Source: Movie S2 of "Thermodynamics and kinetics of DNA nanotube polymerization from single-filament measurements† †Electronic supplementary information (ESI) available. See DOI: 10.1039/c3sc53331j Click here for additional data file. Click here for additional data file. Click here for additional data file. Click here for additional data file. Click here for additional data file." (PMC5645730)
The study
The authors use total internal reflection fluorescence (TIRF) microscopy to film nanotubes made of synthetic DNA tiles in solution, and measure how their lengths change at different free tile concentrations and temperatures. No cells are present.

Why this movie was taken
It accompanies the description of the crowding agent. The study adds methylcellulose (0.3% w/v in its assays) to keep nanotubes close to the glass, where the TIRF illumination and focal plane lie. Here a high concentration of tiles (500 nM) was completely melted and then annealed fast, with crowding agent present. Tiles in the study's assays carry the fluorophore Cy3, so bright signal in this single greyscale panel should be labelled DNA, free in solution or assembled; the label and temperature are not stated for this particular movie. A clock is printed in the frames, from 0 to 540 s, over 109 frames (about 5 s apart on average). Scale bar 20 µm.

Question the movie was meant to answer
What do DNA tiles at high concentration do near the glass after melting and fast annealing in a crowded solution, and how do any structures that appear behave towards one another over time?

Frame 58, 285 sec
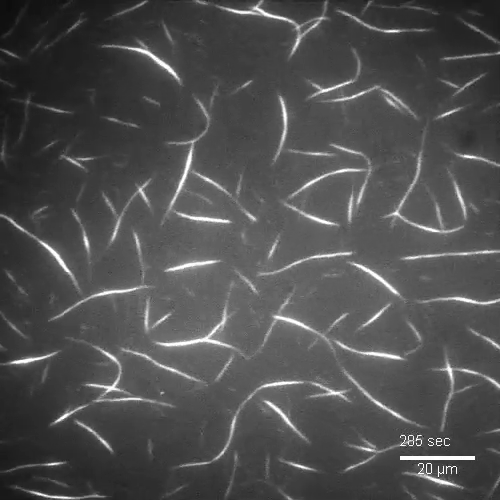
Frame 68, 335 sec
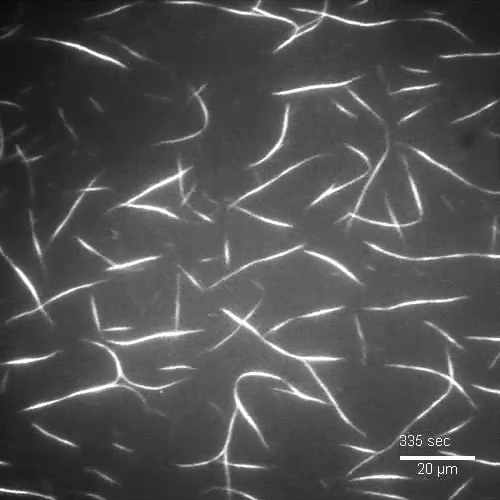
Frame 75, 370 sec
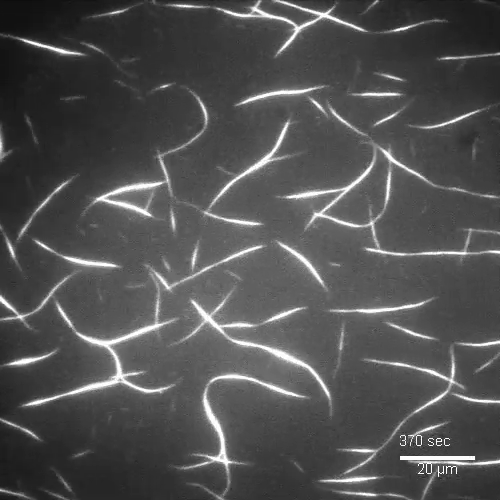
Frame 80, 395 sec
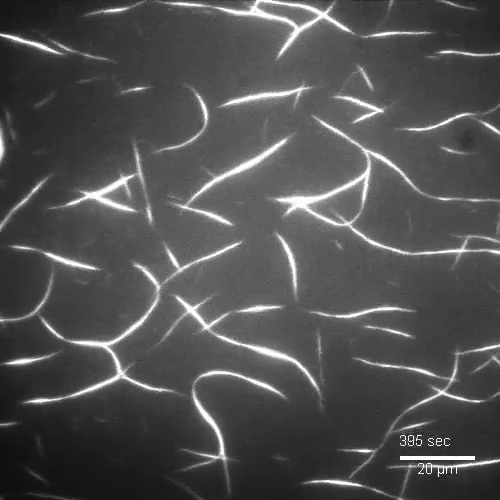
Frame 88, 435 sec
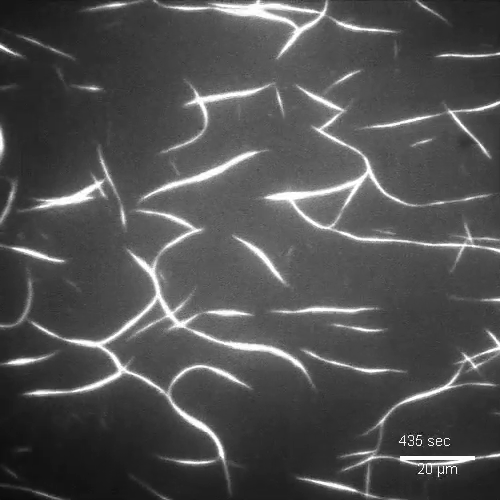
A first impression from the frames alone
Curved tubes hold still with both ends pointing downstream, as if draped over pinned points in the flow. Seen: free tubes drift leftward for most of the movie. One short tube right of the lower-left network moves roughly 20 µm left between about 430 and 540 s. Over the same period the upper C-shaped filament stays within a few µm, as it has since about 275 s, and keeps its bend open toward the downstream side. The tube that becomes the lower-left junction drifts left between about 165 and 245 s, then stops. By 260-275 s it is bent, with both ends to the left. Inference: the apex of each filament is caught on the glass and the drag sweeps the arms back. This would explain long-lived curvature in tubes that should fluctuate thermally. It also dates the anchoring of the lower-left junction to about 260 s, earlier than the notes' 395 s, and suggests that network nodes start at pinned tubes. Built-in lattice curvature is an alternative. The notes mention anchorage but not this shape or how it arises.

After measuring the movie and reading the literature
Drifting DNA tubes snag and bend downstream
While most DNA nanotubes in this movie drift left past the glass, a few are caught at fixed places and bend into arcs whose arms trail downstream, and one of these caught tubes later became a junction of the bundle network.

The decisive test, stopping or reversing the flow, cannot be run on this movie, and the sister movies have no comparable flow. What follows is therefore a reading of shape and motion in one film.

Most DNA nanotubes ride leftward at about 0.2 µm/s. Of the three arcs the reader named, one behaves as described throughout. The apex of the upper C wanders about 1 µm in 285 s and its bend, radius 6-7 µm, always opens downstream. A bundle crosses it and continues left by more than 80 px, so this tube is held locally while its surroundings move.

The lower-left tube fits for a short time. It drifts as a straight rod until about frame 49, halts near x 120, and has both ends swept left by frames 51-53. Other bundles then join it and extend upstream. The reader's date of about 260 s is right, and this one node did begin as a caught tube. The J does not fit: it travels about 40 px left over frames 79-109 while its bend changes direction. A fourth tube, at x 284, bends while held and later slides off and is swept away.

Is the C glued or snagged? From frame 90 to 107 its lower arm shortens by about 4 µm and its upper arm lengthens by about 6 µm, as if it slid over a peg. Yet the ends were picked by eye, the transfer is uneven before and after, and the total rose 8 µm earlier, so joining or telescoping of bundled tubes remains possible. The C lies on a dark spot that was there before any tube. Four of six static places have such a spot nearby, but six of eight dark spots hold nothing, so optical dirt is not excluded.

Across the field, tight static bends open left in 65% and right in 15% of 62 views, against 7% and 18% for 55 moving views. A few filaments supply most of the static views, and weaker bends show little or the opposite bias. Built-in curvature is disfavoured, since two tubes were nearly straight before they stopped. A rough drag estimate gives about 5 µm, so drag is plausible but inferred.

The source describes this movie only as nucleation and side-to-side joining, and calls its glass not too sticky in other assays. Microtubule bundles pinned and bent in flow, with a common orientation, are already published. What is left is a DNA-nanotube case seen at a few sites.

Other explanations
(1) Built-in curvature: against, the lower-left and x 284 tubes are nearly straight before they stop, and tight static bends share a direction while moving ones do not. The flow-reversal test is missing. 0.05. (2) Thermal bends or entanglement with other tubes, no glass anchor: fits the J and the later lower-left arms; for the C, a bundle crosses without dragging it. 0.12 for the C and early lower-left. (3) Stage drift: glass-held features would move too; several stay fixed. 0.03. (4) Arm transfer in the C by growth and shrinkage, end-joining, or telescoping of bundled tubes rather than sliding. Tile-by-tile growth is too slow at the rates of Figs 3-4 (0.04-0.14 layers/s, 14 nm per layer), but the C's total rose about 8 µm in frames 56-80, so joining or telescoping does occur or the end picks err. 0.4. (5) Dark spots are optical dirt and the match is chance: six of eight hold nothing, (470,140) among them, and spots were examined after the fact. 0.4.

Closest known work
Nearest, PMC4379470 (opened): microtubule bundles in flow across their axis bend, are pinned at an arbitrary position, collect more bundles and form arcs of common orientation. Same: flow, pinning, common orientation, pinned bundle as seed. Different: microtubules at a gas-liquid interface, ~100 µm patterns. Left as new: the same kind of event in DNA nanotubes, at a few µm, with possible sliding at one site. PMC4790857 (opened): microtubule segments move toward transient stationary pinning points in cells and bend; dynein force, no flow. Abstracts only: PMC9719553, PMC12802323, PMC12532283 and PMC10940629. Polymer hooking on posts is established knowledge in DNA electrophoresis; my search found no paper on it.

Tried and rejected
Whole-frame phase correlation as late drift measure: locks on held structures. Automatic apex tracking of lower-left and J: confused by crossing tubes; replaced by reading gridded enlargements. Locating the static bright dot by window maximum: wrong window, discarded; it is seen fixed in views and kymograph but may be a camera feature. Dark-spot contrast over time: masked by tubes, undecided. Dark spots as a general rule: rejected, 6 of 8 hold nothing. J as a held tube: rejected. My first argument that growth could not change the C's arm lengths: weakened, since total length rose 8 µm in frames 56-80. Display rescaling at frames 27, 30, 89 changes brightness, not positions.

